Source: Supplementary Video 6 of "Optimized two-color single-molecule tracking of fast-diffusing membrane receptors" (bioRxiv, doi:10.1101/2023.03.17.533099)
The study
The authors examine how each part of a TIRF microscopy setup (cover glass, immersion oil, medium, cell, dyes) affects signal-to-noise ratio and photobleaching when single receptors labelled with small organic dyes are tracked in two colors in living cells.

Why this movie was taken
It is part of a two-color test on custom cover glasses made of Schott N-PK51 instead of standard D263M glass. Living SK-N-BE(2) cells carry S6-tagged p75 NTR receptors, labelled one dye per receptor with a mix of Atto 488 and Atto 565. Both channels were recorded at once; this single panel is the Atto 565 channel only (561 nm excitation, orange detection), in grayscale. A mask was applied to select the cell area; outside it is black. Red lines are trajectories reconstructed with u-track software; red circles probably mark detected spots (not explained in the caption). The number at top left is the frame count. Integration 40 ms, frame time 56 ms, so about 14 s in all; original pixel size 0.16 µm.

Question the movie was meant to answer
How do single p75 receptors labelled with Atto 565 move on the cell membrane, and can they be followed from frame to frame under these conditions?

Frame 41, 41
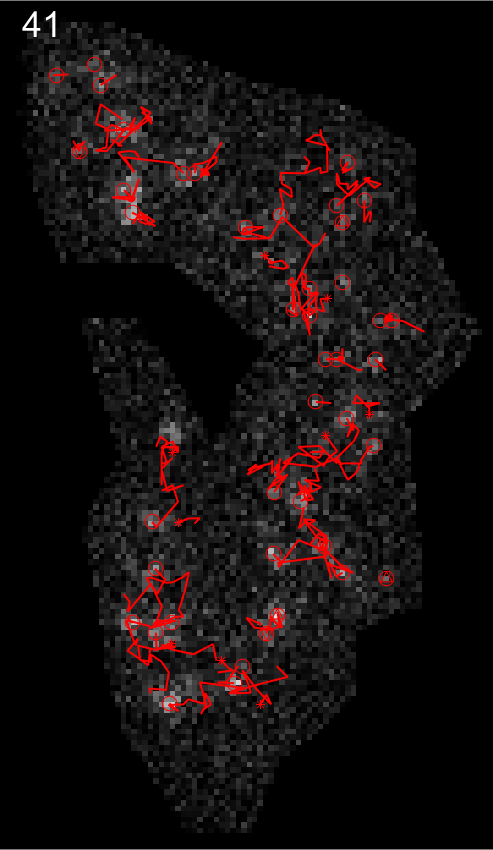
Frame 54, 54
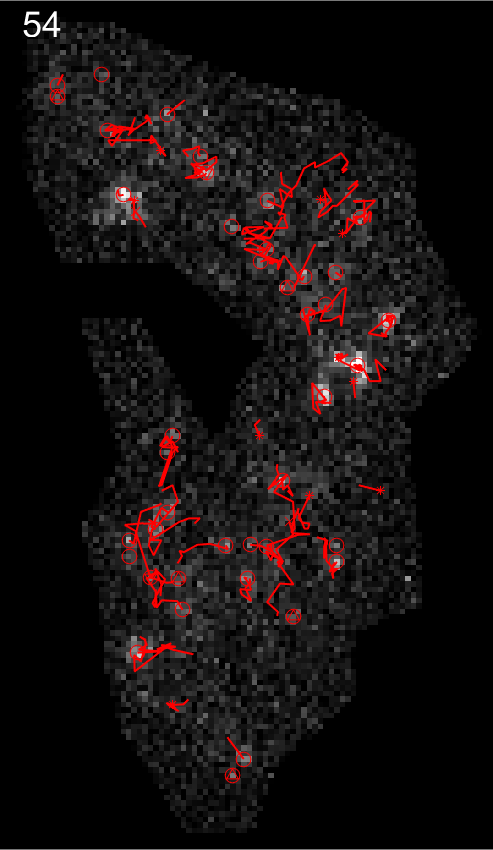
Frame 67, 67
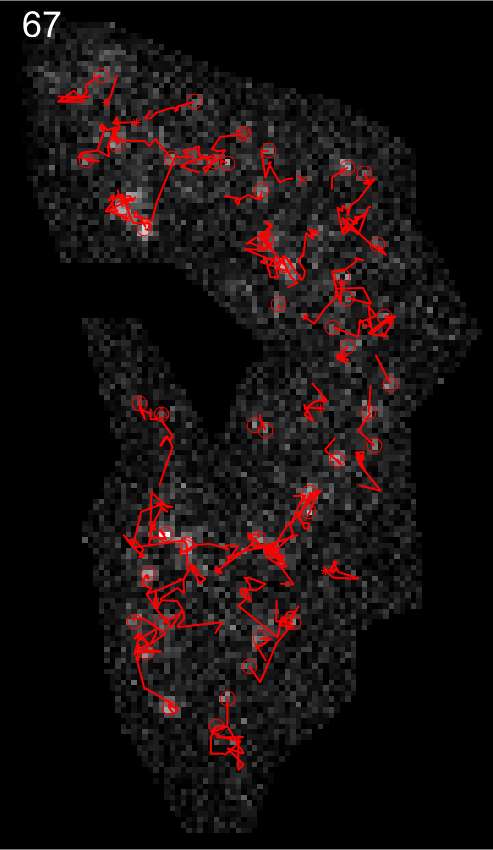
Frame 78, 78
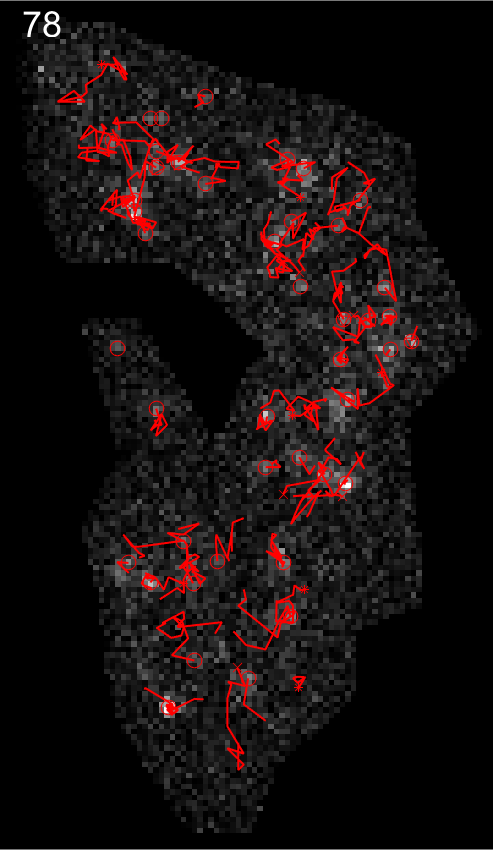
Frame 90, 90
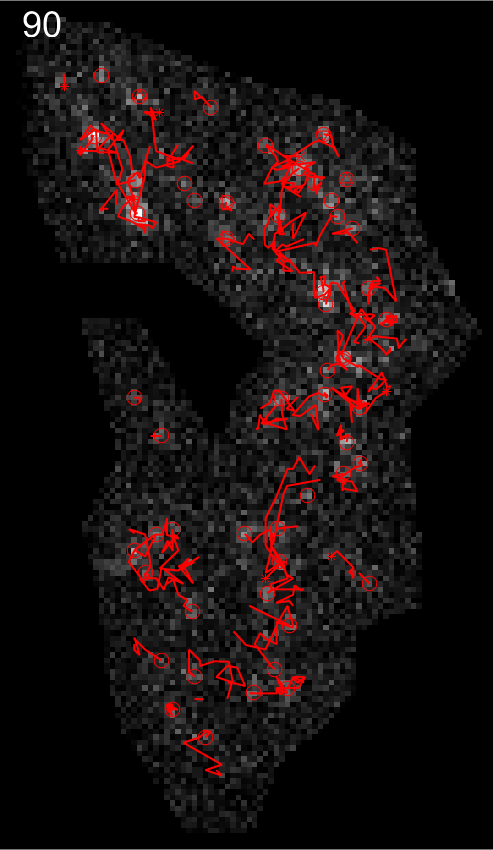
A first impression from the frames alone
The fixed spots act as an internal bleaching clock and suggest that short tracks are not caused by bleaching. The lower left spot is seen from about 41 almost to the end (nearly 12 s), the upper from about 123 (about 7 s) and the right central from about 108 to 222 (over 6 s). Most mobile tracks break in under half a second. If the fixed spots are single Atto 565 dyes under the same illumination, whether on receptors or on glass, bleaching is far too slow to end most tracks. Missed dim spots, motion blur, crossings or axial movement would then set track length. This bears directly on the study's question of what limits tracking. The caveat is that a fixed spot could hold several dyes, and the longest-lasting spots are a selected sample.

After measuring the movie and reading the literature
Short tracks probably end before dyes bleach
In one cell, dyes stuck to the glass beside it disappear too slowly to explain most breaks in the tracks of moving receptors, so bleaching is probably the minor cause, but a direct search for the same receptor after each break found nothing above chance.

The test that speaks against the idea comes first. If a receptor's dye survives when its track breaks, the receptor should be found again close by. After 502 track ends it was not found more often than chance: a circle within 3 px and 3 frames in 250 of 502, chance 52%; a new long track in 9, chance 5%. The field is crowded and the test weak, but it gives the reading no direct support.

What remains is a comparison of rates in one cell. The three motionless spots are real, with corrected times: upper from frame 94, right 109-226, lower lit from about 40 but strictly still only from 153. None of the three bleaches in a clean step, and they are selected survivors, so they make a weak clock.

Dyes stuck to bare glass in the same movie are a better one. All 76 events, under the cutoff used for tracks, would let dye loss explain 32% of mobile track breaks (95% 23-45%). The 14 present at the start give 14% (7-29%). Detachment and blinking count as losses, and synthetic spots show the method reads short, so these shares lean high. But half of the glass events are brief: 36 of 76 last under 20 frames, as short as many tracks.

The same linker holds fixed sites longer: 10 tracks, one break per 52 frames, against one per 14 for 546 other tracks. In one case the software marks the upper track as ended at frame 245 while the spot stays lit to 251. Short tracks recur in 3 of 3 other overlays; the glass clock could be used in only 1 of 2 Atto 565 movies.

Which failure breaks tracks is mostly untested. Dim tracks break about twice as often as bright ones, while speed changes the rate little, so motion blur looks weaker than the first reader supposed. Spots dim only at the last detection, which fits a dim final frame, axial movement or a dye dying within it. Crossings, blinking and axial movement were not separated.

The source largely implies the conclusion. Figs 6 and 7 give Atto 565 lifetimes of about 20-100 s. The text blames missed detections in the 488 channel and describes adsorbed dyes. Its simulation, with no bleaching listed, yields 2458 tracks from about 384 particles (division mine). Fig 8, which shows this experiment, plots only diffusion. The nearest other paper, PMC11082114, describes how dimness and blur cause missed and wrong links for the same receptor. New is only the in-movie comparison: one cell, from drawn overlays, and ordinary in kind.

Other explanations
- Bleaching ends most mobile tracks: about 10%. Against: both glass clocks put it under half (upper limits 29% and 45%), the paper's lifetimes of about 20-100 s and its bleaching-free simulation. For: no re-detection above chance after 502 ends; 36 of 76 glass events are short.
- Receptors leave the lit layer, or fade axially: open. Amplitude is 66 at the last circle against 76-81 in the five before (502 ends), a drop confined to the last detection. It fits a dim final detection, axial loss, or a dye dying within the frame.
- Blinking: a contributor, not counted. One glass spot (175,15) goes dark for 10 and 14 frames and returns to its level; rebinding not excluded.
- Motion blur: weak. Break rate changes only from one per 16.1 to one per 12.0 frames with speed.
- The three spots are glass-adsorbed dyes rather than receptors: about 75%; their size and scatter match dyes outside the cell. Multi-dye aggregates: about 25% for any one.
- Reconstruction artefact: my linker may over-fragment. It was not validated on known tracks, and fixed sites are easier to link.

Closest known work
- Source preprint 10.1101/2023.03.17.533099 (opened): same movie and dye, bleaching lifetimes, adsorbed dyes, missed detections named. Left as new: only the numerical comparison of track breaks with an in-movie glass clock, in one cell.
- PMC11082114 (opened in part), nearest other paper: p75NTR in SK-N-BE(2) cells. Says low SNR and motion blur cause missed detections and wrong links, and errors grow with density, time step and D. It studies D, not track duration, and found too much photobleaching at longer frame times.
- PMC9451534 (opening only): short tracks attributed to photobleaching and shallow depth of field.
- PMC8295357, PMC10356854 (openings only): photobleaching as the limit on observation time.

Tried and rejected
- Re-detection after 502 track ends: at or below chance. Against the reading.
- Slower breaking for slower spots, expected from motion blur: only a small effect.
- Earlier estimate that loss explains at most 13-30% of breaks: mixed two cutoffs; replaced by 14% (7-29) and 32% (23-45).
- Single-step bleaching of the three named spots: 0 of 3.
- Hand-picked glass spots: longer-lived than the full set, so dropped.
- First synthetic control failed because the mask covered the field; rerun.
- Small radius as a definition of immobile: those tracks were short (mean 14.6, n=77).
- Whole-cell decay: flat, but replenishment not excluded.
- D263M glass clock: 4 events, too few.
- Not run: simulated tracks through the overlay linker; per-frame detection probability against speed.

